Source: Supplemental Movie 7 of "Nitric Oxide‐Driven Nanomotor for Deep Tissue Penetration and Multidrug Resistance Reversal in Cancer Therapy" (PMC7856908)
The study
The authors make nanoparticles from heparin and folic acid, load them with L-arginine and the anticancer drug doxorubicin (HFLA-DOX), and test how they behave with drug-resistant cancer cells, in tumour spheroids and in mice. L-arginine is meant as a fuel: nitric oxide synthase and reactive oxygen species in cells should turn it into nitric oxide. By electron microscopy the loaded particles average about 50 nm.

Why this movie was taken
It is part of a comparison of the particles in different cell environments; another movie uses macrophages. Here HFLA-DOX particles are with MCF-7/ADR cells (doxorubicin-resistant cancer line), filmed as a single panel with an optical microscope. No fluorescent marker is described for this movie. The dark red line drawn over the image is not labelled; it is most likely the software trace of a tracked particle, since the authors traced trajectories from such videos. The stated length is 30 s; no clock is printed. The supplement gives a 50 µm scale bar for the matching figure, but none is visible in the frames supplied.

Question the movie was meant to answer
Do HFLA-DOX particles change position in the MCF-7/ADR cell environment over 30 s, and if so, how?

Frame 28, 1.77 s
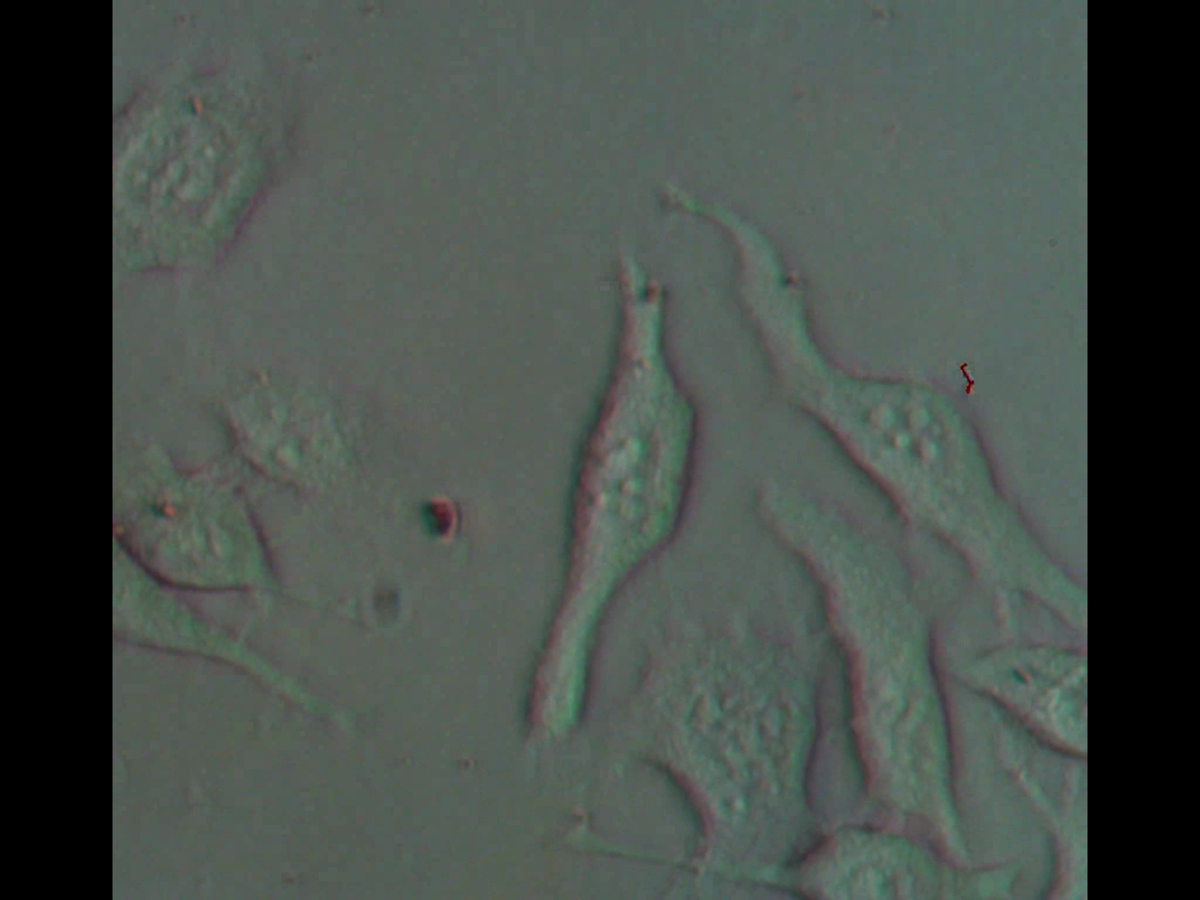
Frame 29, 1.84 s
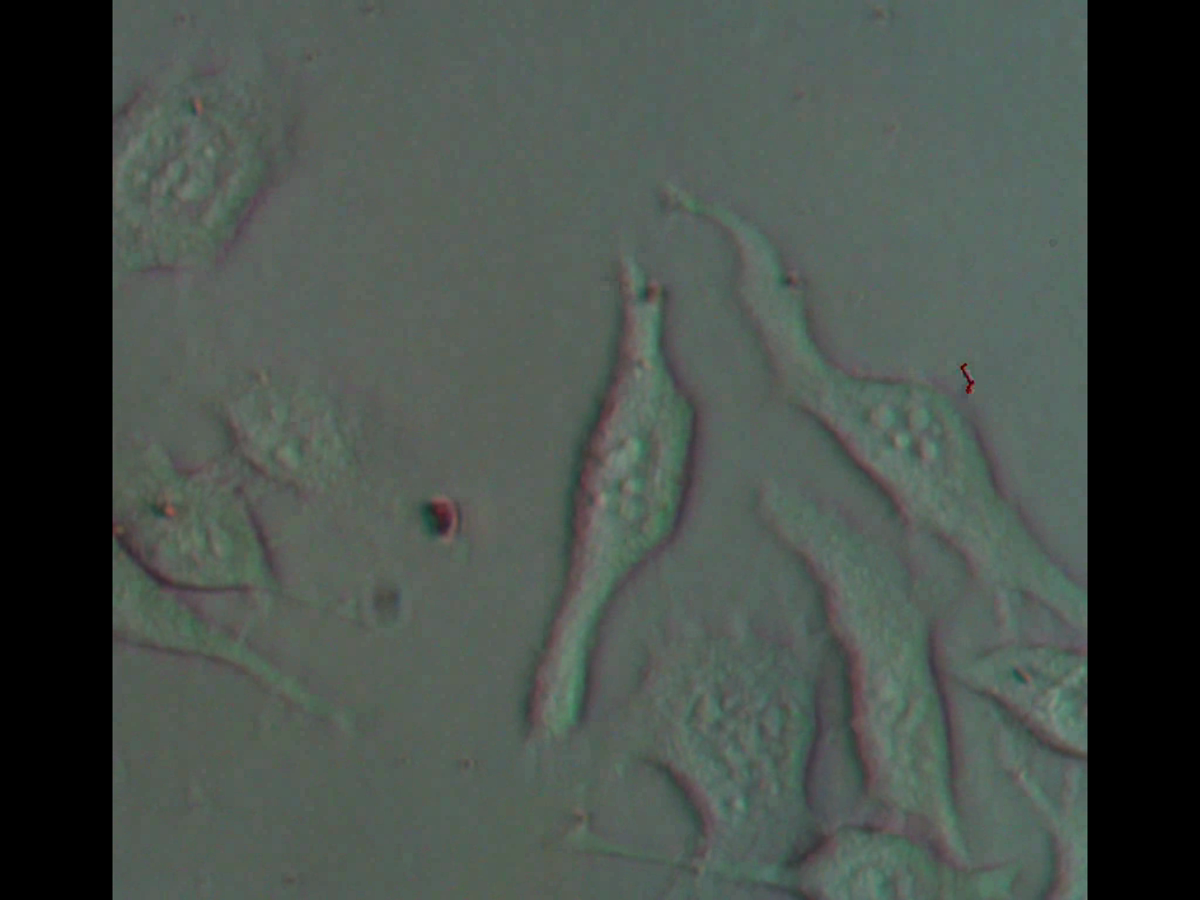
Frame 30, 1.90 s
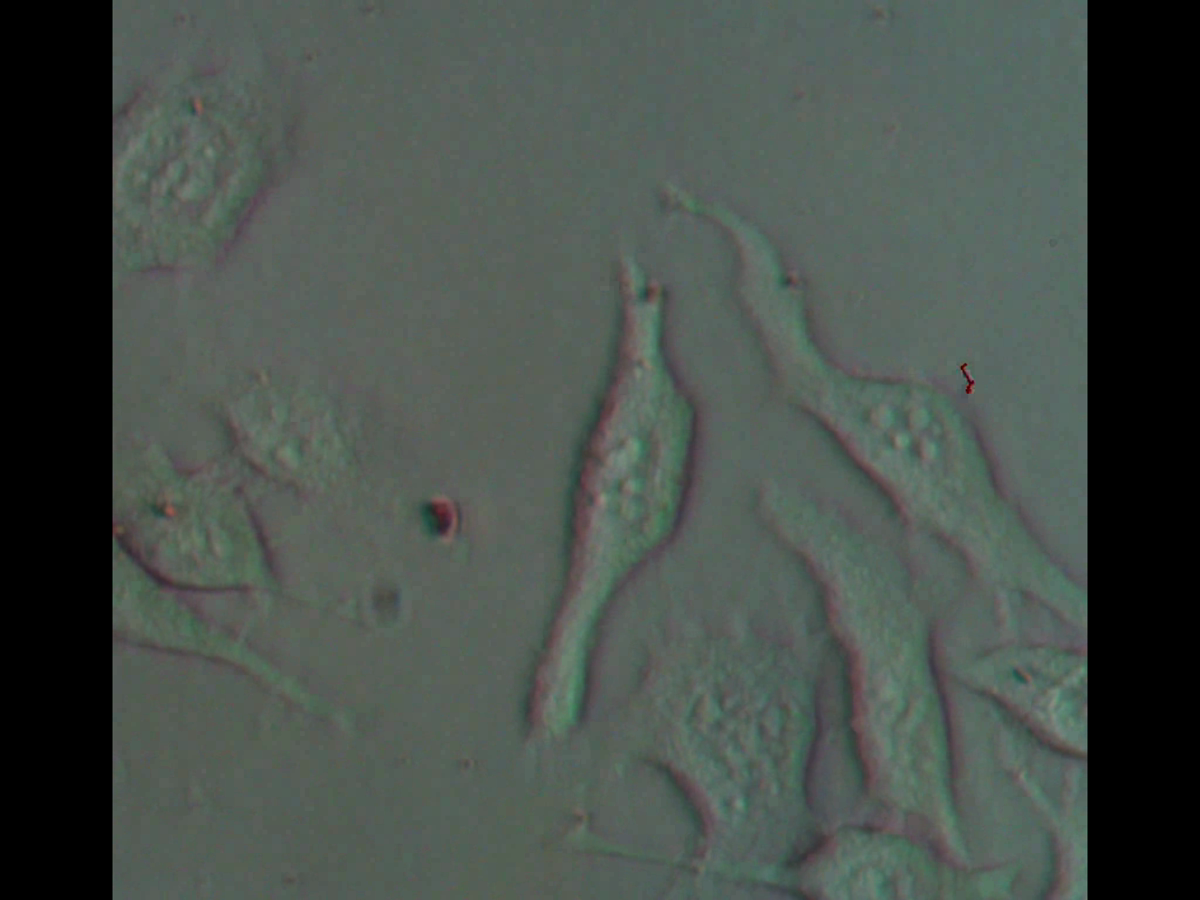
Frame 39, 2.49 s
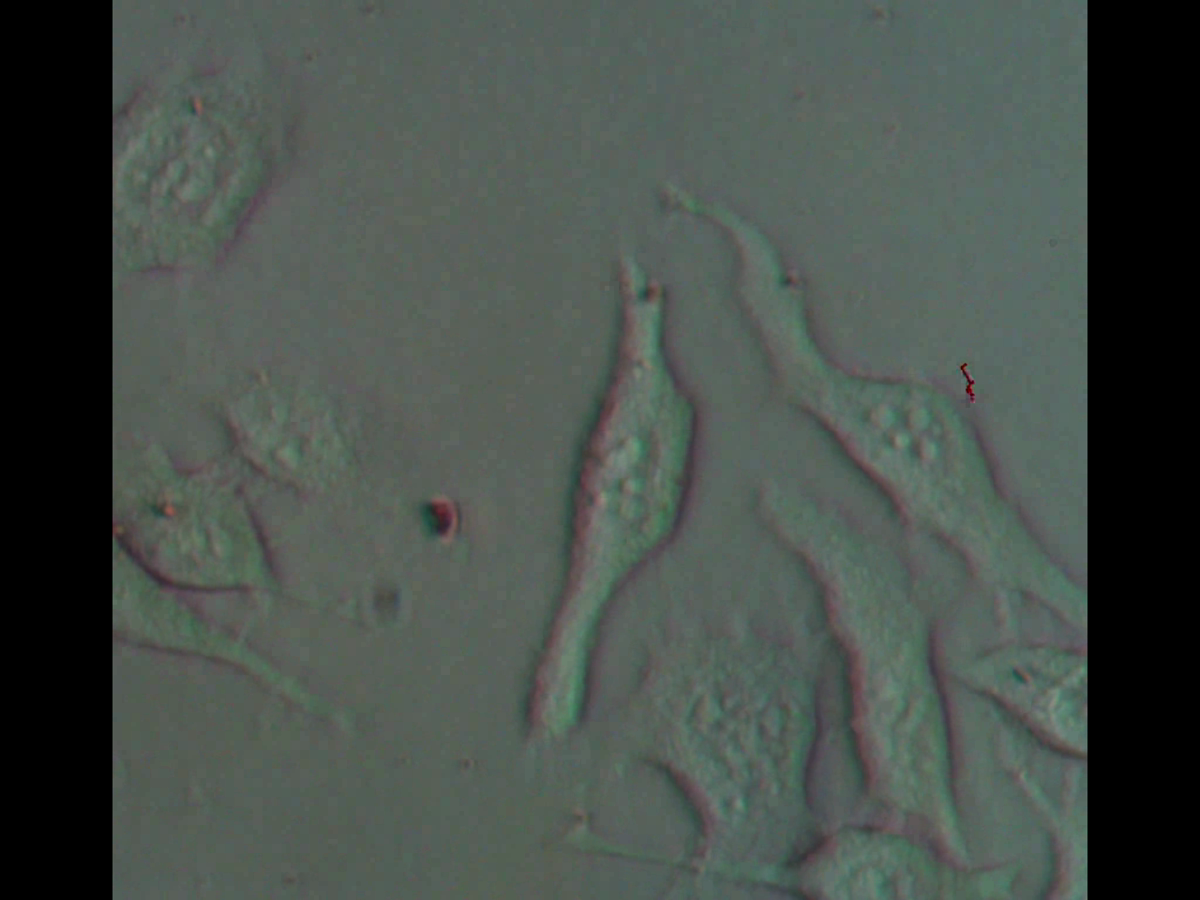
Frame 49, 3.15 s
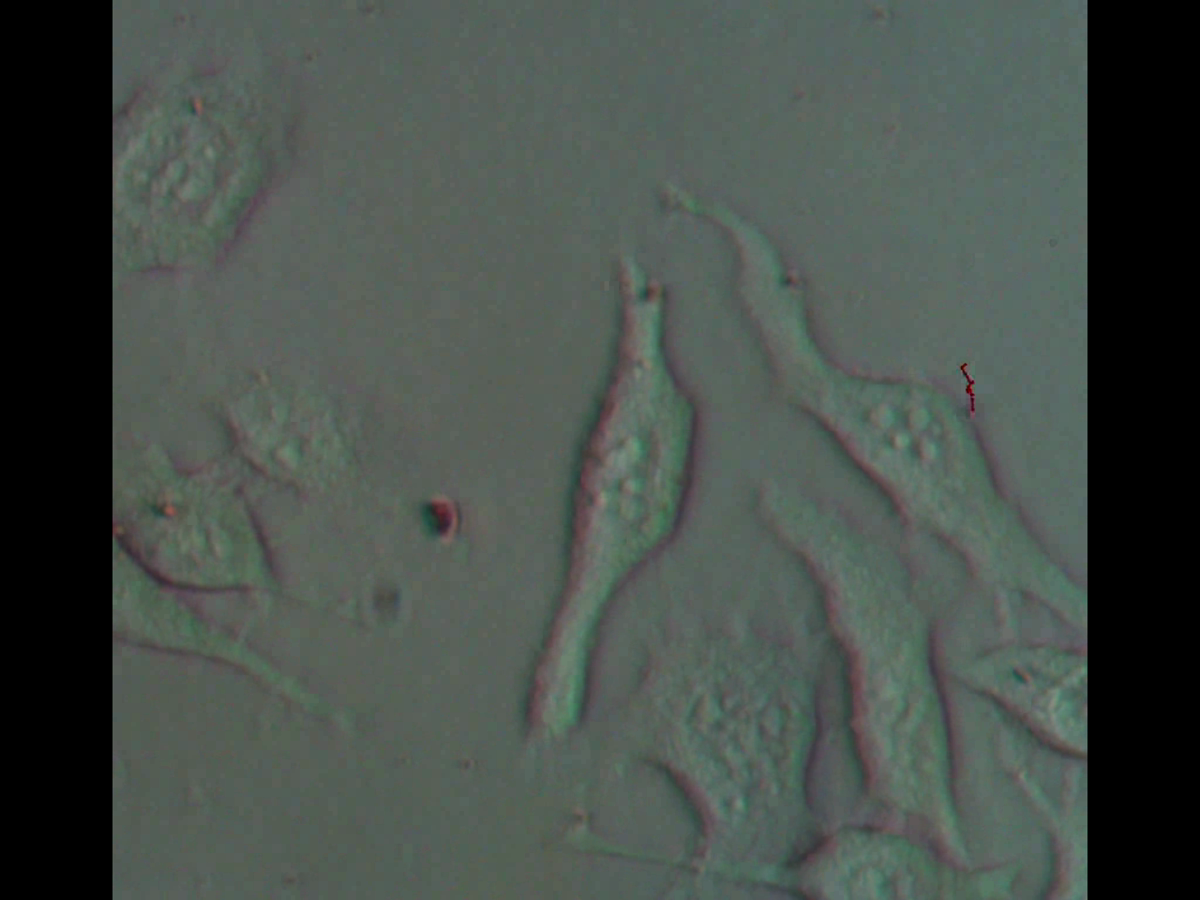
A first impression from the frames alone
The particle advances along a nearly one-dimensional lane beside the cell, with much less sideways wander than free diffusion should give. Seen: from 2.49 to 5.12 s the trace runs almost straight. It advances about six times further than it strays sideways, and on the kymograph the particle's image stays close to one sampled line. The same particle wanders widely sideways at about 11-18 s. Established: free diffusion is isotropic, so steady drift added to it should leave the sideways jitter intact. On the notes' guessed scale, sideways spread is about 0.6 um, against roughly 2 um expected for a free micrometre-sized cluster over this time. Inference: the particle may be guided by the flank (a corner between cell and dish, a membrane edge or a matrix track), or may be larger and less diffusive than assumed and carried by flow. The notes compared only total displacement with diffusion, so they did not test this. It could change the choice between propulsion, flow and guidance.

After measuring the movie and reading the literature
Straight stretch of a drifting speck beside a cell
One speck near a cancer cell moves almost straight for about two and a half seconds, but it crosses the cell's edge instead of following it and goes just as straight again later over the cell body, so ordinary drift of a particle a few micrometres across is enough to explain it, although guidance by the cell cannot be strictly ruled out from a single track.

What drives this motion was not tested. That needs raw coordinates, many particles and free inert beads in the same dish; here there is one track in one movie.

The first reader saw a speck beside a spindle-shaped cancer cell advance almost straight and suspected guidance by the cell's flank. The straight run is real: over frames 39-79 the tip travels 9.8 um with 0.26 um of sideways scatter, and the speck's own dark image moves with the drawn line. That scatter is finer than the roughly 0.7 um steps in which the line is drawn.

The guiding-lane reading is not supported. The path passes from the medium side of the border to the cell side. A separate stretch over the cell body, frames 318-358, is about as straight (ratio 10.6 against 12.3). With drift removed, sideways over along-path scatter is 0.72 in the run, inside the 0.41-1.83 spread of ten fixed windows along the track. And the expected 2 um was an end-to-end displacement: scatter about a fitted line is 0.46 um for a 1 um sphere and 0.26 um for D of 0.2 um2/s, reasonable for an object whose image is several micrometres across.

Several measurements go the other way. Short-lag jitter in the run is 2-3 times lower sideways than along, as a lane would give, though codec lag makes this approximate. My border angle, 32 degrees against 11 for the path, rests on six hand-picked points; lower down the weak ridge is nearly vertical. Simulated drift with D of 0.2 yields such a window in 11% of fixed windows at the local speed but only 1.1% at the overall speed. No constant D fits the whole track: jitter rises several-fold in both directions after frame 79, then falls. The cause is open.

Flow against propulsion is undecided. The authors read a parabolic displacement curve as self-propulsion and show compact HF-DOX tracks; shared drift curves it upward too (PMC6744498). In the NOS-inhibited and macrophage movies all four untracked bodies measured drift at 3.3-7.0 px/s, comparable with this speck, but they are unidentified and out of focus, and tracked specks there stay still. This movie has no second mover.

Figure S23 draws this track; the passages read do not compare jitter by direction. I conclude a drifting particle with ordinary wobble, about 80% likely.

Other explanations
1. Guidance by flank, membrane edge or matrix track: about 10%. For: sideways short-lag D lower than along in the run; lower border possibly near-parallel; the run ends at the border with a sharp turn onto the cell. Against: the path crosses the border; equal straightness over the cell body.

2. NO self-propulsion without guidance: about 25% as the cause of the drift. For: parabolic MSD and compact HF-DOX tracks, n = 10; still tracked specks under NOS inhibition. Against: shared drift also curves the MSD upward (PMC6744498); most HFLA-DOX tracks in Fig. 1G run nearly vertical by eye. Straightness does not separate flow from propulsion.

3. Drawing or codec hides sideways steps: about 40% likely to matter, because scatter is below the drawing quantum and tip updates lag. It does not create the run: the particle's own image follows it.

4. Change in mobility on reaching the cell (contact, rolling, or tracker jitter on textured cell): about 50% as the reason for the noisier stretch after frame 79. For: jitter rises in x and y. Against: quiet again at 318-358 over the cell.

5. Stage drift: about 1%. The scene moves 0.65 px or less, the particle about 180 px.

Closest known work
Nearest: PMC6744498 (opened). Simulated Brownian tracks with a constant shared shift, imitating convection, give an upward-curving MSD. Same: drift plus diffusion looks directed. Differs: simulation, no cells. Left as new: nothing of substance, only that one published nanomotor track can be read this way.

PMC4748132 (opened): Janus microswimmers dock at and move along step edges, for longer with more fuel. Same: the guidance idea. Differs: engineered steps; here the path crosses the edge.

PMC6393443 (opened): same NO-motor concept, including a heparin/folic acid version, with straight lines in 5-20% H2O2. Differs: no cell-border guidance in the passages read.

PMC4686856 (title and abstract only): boundaries steer Janus spheres. PMC5249096 (title and abstract only): nanoparticle tracks near cells can contain several motion types.

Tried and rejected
Tip position from frame-to-frame redness change was too noisy under compression; replaced by per-pixel step times and a path fit. A search of this movie for other drifting bodies recovered the tracked particle but no other mover above noise, so flow in this dish is inferred. The dark body at the right of S9 (36 px/s over about 6 s) was not identified on viewing and is not used. A single constant D for the whole track was rejected. Border angle by automatic ridge was unreliable at y 405-425, where contrast is weak, so the 32 deg figure is a hand selection.

